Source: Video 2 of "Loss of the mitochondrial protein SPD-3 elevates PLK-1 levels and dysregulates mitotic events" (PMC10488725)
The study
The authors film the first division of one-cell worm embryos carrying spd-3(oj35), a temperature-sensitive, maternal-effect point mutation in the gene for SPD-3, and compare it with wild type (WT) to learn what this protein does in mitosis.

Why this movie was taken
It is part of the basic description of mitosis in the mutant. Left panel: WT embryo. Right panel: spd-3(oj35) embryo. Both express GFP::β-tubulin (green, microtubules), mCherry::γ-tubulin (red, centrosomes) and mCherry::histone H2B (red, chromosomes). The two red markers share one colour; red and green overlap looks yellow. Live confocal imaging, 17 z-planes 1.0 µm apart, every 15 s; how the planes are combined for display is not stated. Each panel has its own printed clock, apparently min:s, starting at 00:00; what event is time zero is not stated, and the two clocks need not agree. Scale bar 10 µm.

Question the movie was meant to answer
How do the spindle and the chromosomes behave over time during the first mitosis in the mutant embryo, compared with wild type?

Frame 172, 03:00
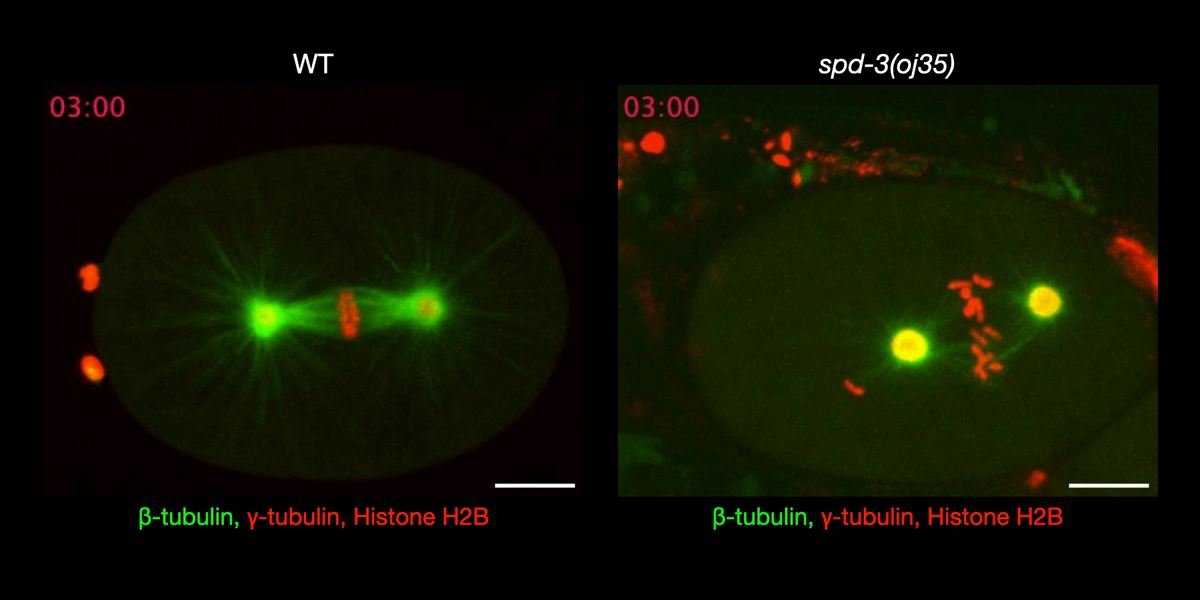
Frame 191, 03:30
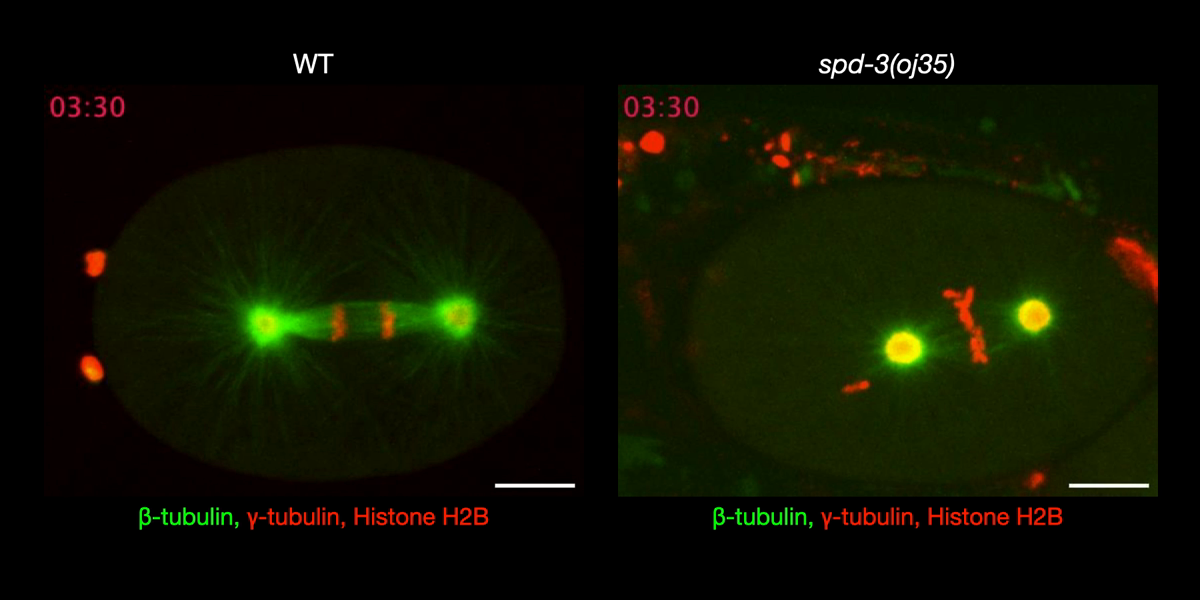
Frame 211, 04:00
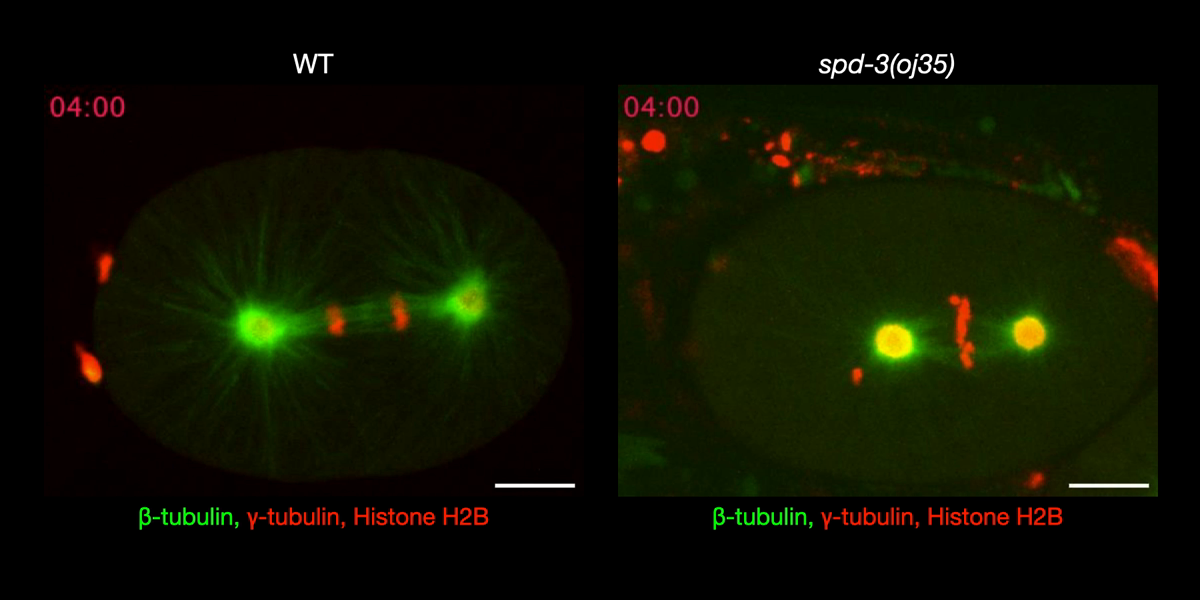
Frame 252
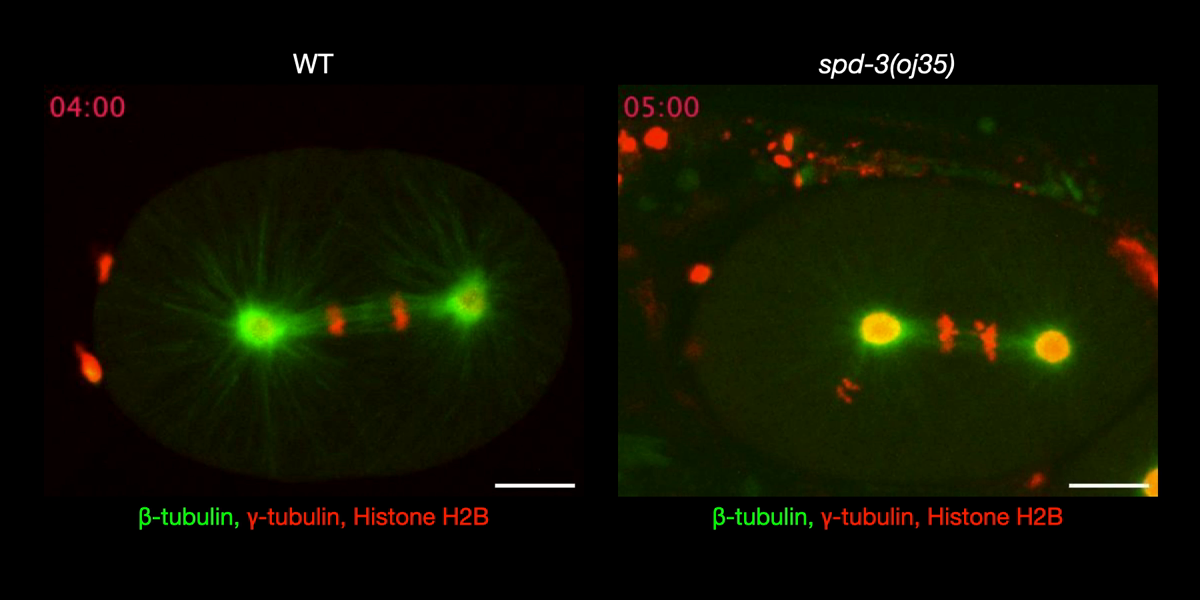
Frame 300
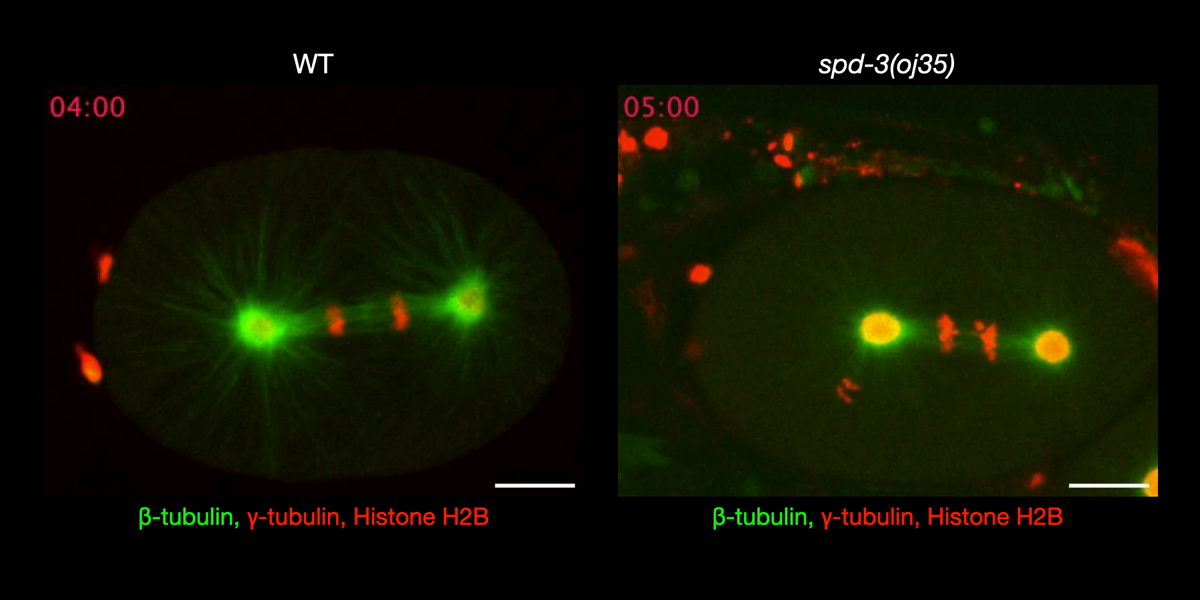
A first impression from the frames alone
Excluded chromosome opens into two strands in step with plate splitting. Seen: the stray chromatin is one compact spot at 04:15, lobed at 04:30, about four-lobed at 04:45, and two roughly parallel beaded strands at 05:00. The main plate splits over the same interval (single at 04:15, two sets at 04:30). The strands stay about a micron apart and neither moves to a pole. Known: cohesin cleavage at anaphase is triggered by separase, and bipolar pulling normally moves the sisters apart. Inference: separase activity reaches a chromosome outside the spindle, and sisters can come apart a little without opposing poles pulling. It acts as an in-cell reporter that separates cohesion loss from spindle force. The four lobes also leave room for two chromosomes or fragments lying together, or for a curved rod turning in view.

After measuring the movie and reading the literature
A stranded chromosome splits on schedule at anaphase
In one mutant worm embryo, a single chromosome stranded behind a spindle pole opened into two parallel strands within about 15 seconds of the other chromosomes separating, but the strands were only about 1.5 micrometres apart at the end of the clip and neither had moved closer to the pole.

What cannot be tested comes first. Separase, cohesin, kinetochores and attachment were not imaged on this chromosome, and only one stray chromosome, in one embryo, was found in the main movie and the five others opened. Everything about mechanism is inference.

What is seen: in the spd-3(oj35) zygote one chromosome never joins the spindle and stays behind the anterior centrosome. For over four minutes it is a single rod, about 1 um wide, that tumbles and bends but is never resolved as two. At 02:45-03:15, when the others are best spread, it holds 8.6-8.8% of the chromatin signal, close to the one-twelfth expected of one replicated chromosome; later values of 10-15.5% are higher, and I could not correct them for plate overlap and saturation.

The rod is end-on at 04:15, when the plate is single. At 04:30 the plate has split by 2 um and the stray is lobed; at 04:45 it is four-lobed; at 05:00 it is two parallel beaded strands, with centres about 1.5 um apart. At higher thresholds one strand breaks, giving three pieces. The open state rests on two time points, because the clip then repeats one image.

The simplest reading is that cohesion is lost throughout the cell at anaphase and the stray responds with the rest. The only related support is one spd-3;mdf-2(RNAi) embryo without a plate, whose chromosomes become doubled or lobed in place at about 04:30, but they lie between two poles and were judged by eye. A turning bent rod or two overlapping chromosomes is less likely but not excluded in a projection.

The first reader's stronger claim, separation without spindle force, goes too far. The axis between the strands points at the anterior centrosome to within about 4 degrees in all fits but one at 04:45 and 05:00, and the chromosome moved 2.5 um toward that centrosome and back before anaphase. It may be held by one pole or pushed by astral microtubules. Pulling from opposite poles was probably absent, given its position, but this is untested.

The authors' Fig 1D shows the stray as one spot at 210 s and two at 270 s without comment; passages found discuss only segregation without a plate after checkpoint depletion. Fly fragments lacking kinetochores also lose cohesin in step with intact chromosomes. This is an uncommented single example of a known principle. The deciding experiment is fine z-stacks of several strays with kinetochore, cohesin and tubulin markers, with and without separase and microtubules.

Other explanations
1. One bent rod turning in view, about 8%. For: it turned end-on at about 04:15 and had bent before (01:30, 03:45). Against: earlier bends stayed one body; at 05:00 two strands with a gap at thresholds 80-100 and similar signal.
2. Two chromosomes or fragments together from the start, about 7%. For: maximum projection of 1 um planes could hide a pair; histone share 10-15.5% at 03:30-05:00; three or four lobes. Against: 8.6-8.8% at the best-spread times, one rod width, never resolved as two before 04:30.
3. Sisters loosened before anaphase and only revealed by rotation, about 5%. Side-on views to 03:30 show one rod; not excluded from 03:45 to 04:15.
4. Display or compression artefact: negligible; strands persist over repeated frames and two spots appear in published Fig 1D.
Within the favoured reading: force-free drift or recoil about 30%, single-pole or astral force about 70%; the movie cannot decide.

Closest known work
Nearest opened: PMC7886193 (passages). In fly neuroblasts, fragments lacking kinetochores lose cohesin in step with intact chromosomes but separate later, with help from topoisomerase and microtubule plus ends. Same: cohesion loss without kinetochore pulling. Differs: fragments on the spindle, delayed separation, cohesin imaged. Left as new: a whole chromosome behind a pole in a worm zygote opening within one 15 s frame of the plate, spaced along the axis to the near pole, in one embryo.
PMC2991249 (passages opened): worm embryos, checkpoint-dependent block of sister separation after CYB-3 loss; no chromosome outside the spindle in passages read.
PMC6303103 (passages opened): mono-oriented chromosomes and monopolar spindles in worm embryos; passages read do not describe sister opening.
PMC3149067 (abstract opening only): human chromatids scatter after long metaphase; uncoordinated.
PMC13175033 (abstract opening only): abrupt synchronous sister separation in fission yeast.
Sister separation in cells without a working spindle is long known (from memory, not tested here).

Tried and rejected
Spliced or repeated frames as the cause: rejected. Histone copy number over the whole clip: usable only at 02:45-03:15; later values run 10-15.5%. Microtubule fibre on the stray: green over it has a halo resembling bleed-through or compression, so attachment cannot be judged. Poleward movement: none after plate splitting; distance to the anterior centrosome grows from 7.8 to 8.7 um between 04:30 and 05:00. Second stray behind a pole: none in frames viewed. Tests needed but not possible here: z-stack, cohesin or kinetochore marker, separase or microtubule removal, further embryos with strays. Literature: no description of this exact event in the searches, which cover titles and abstracts of open papers only.

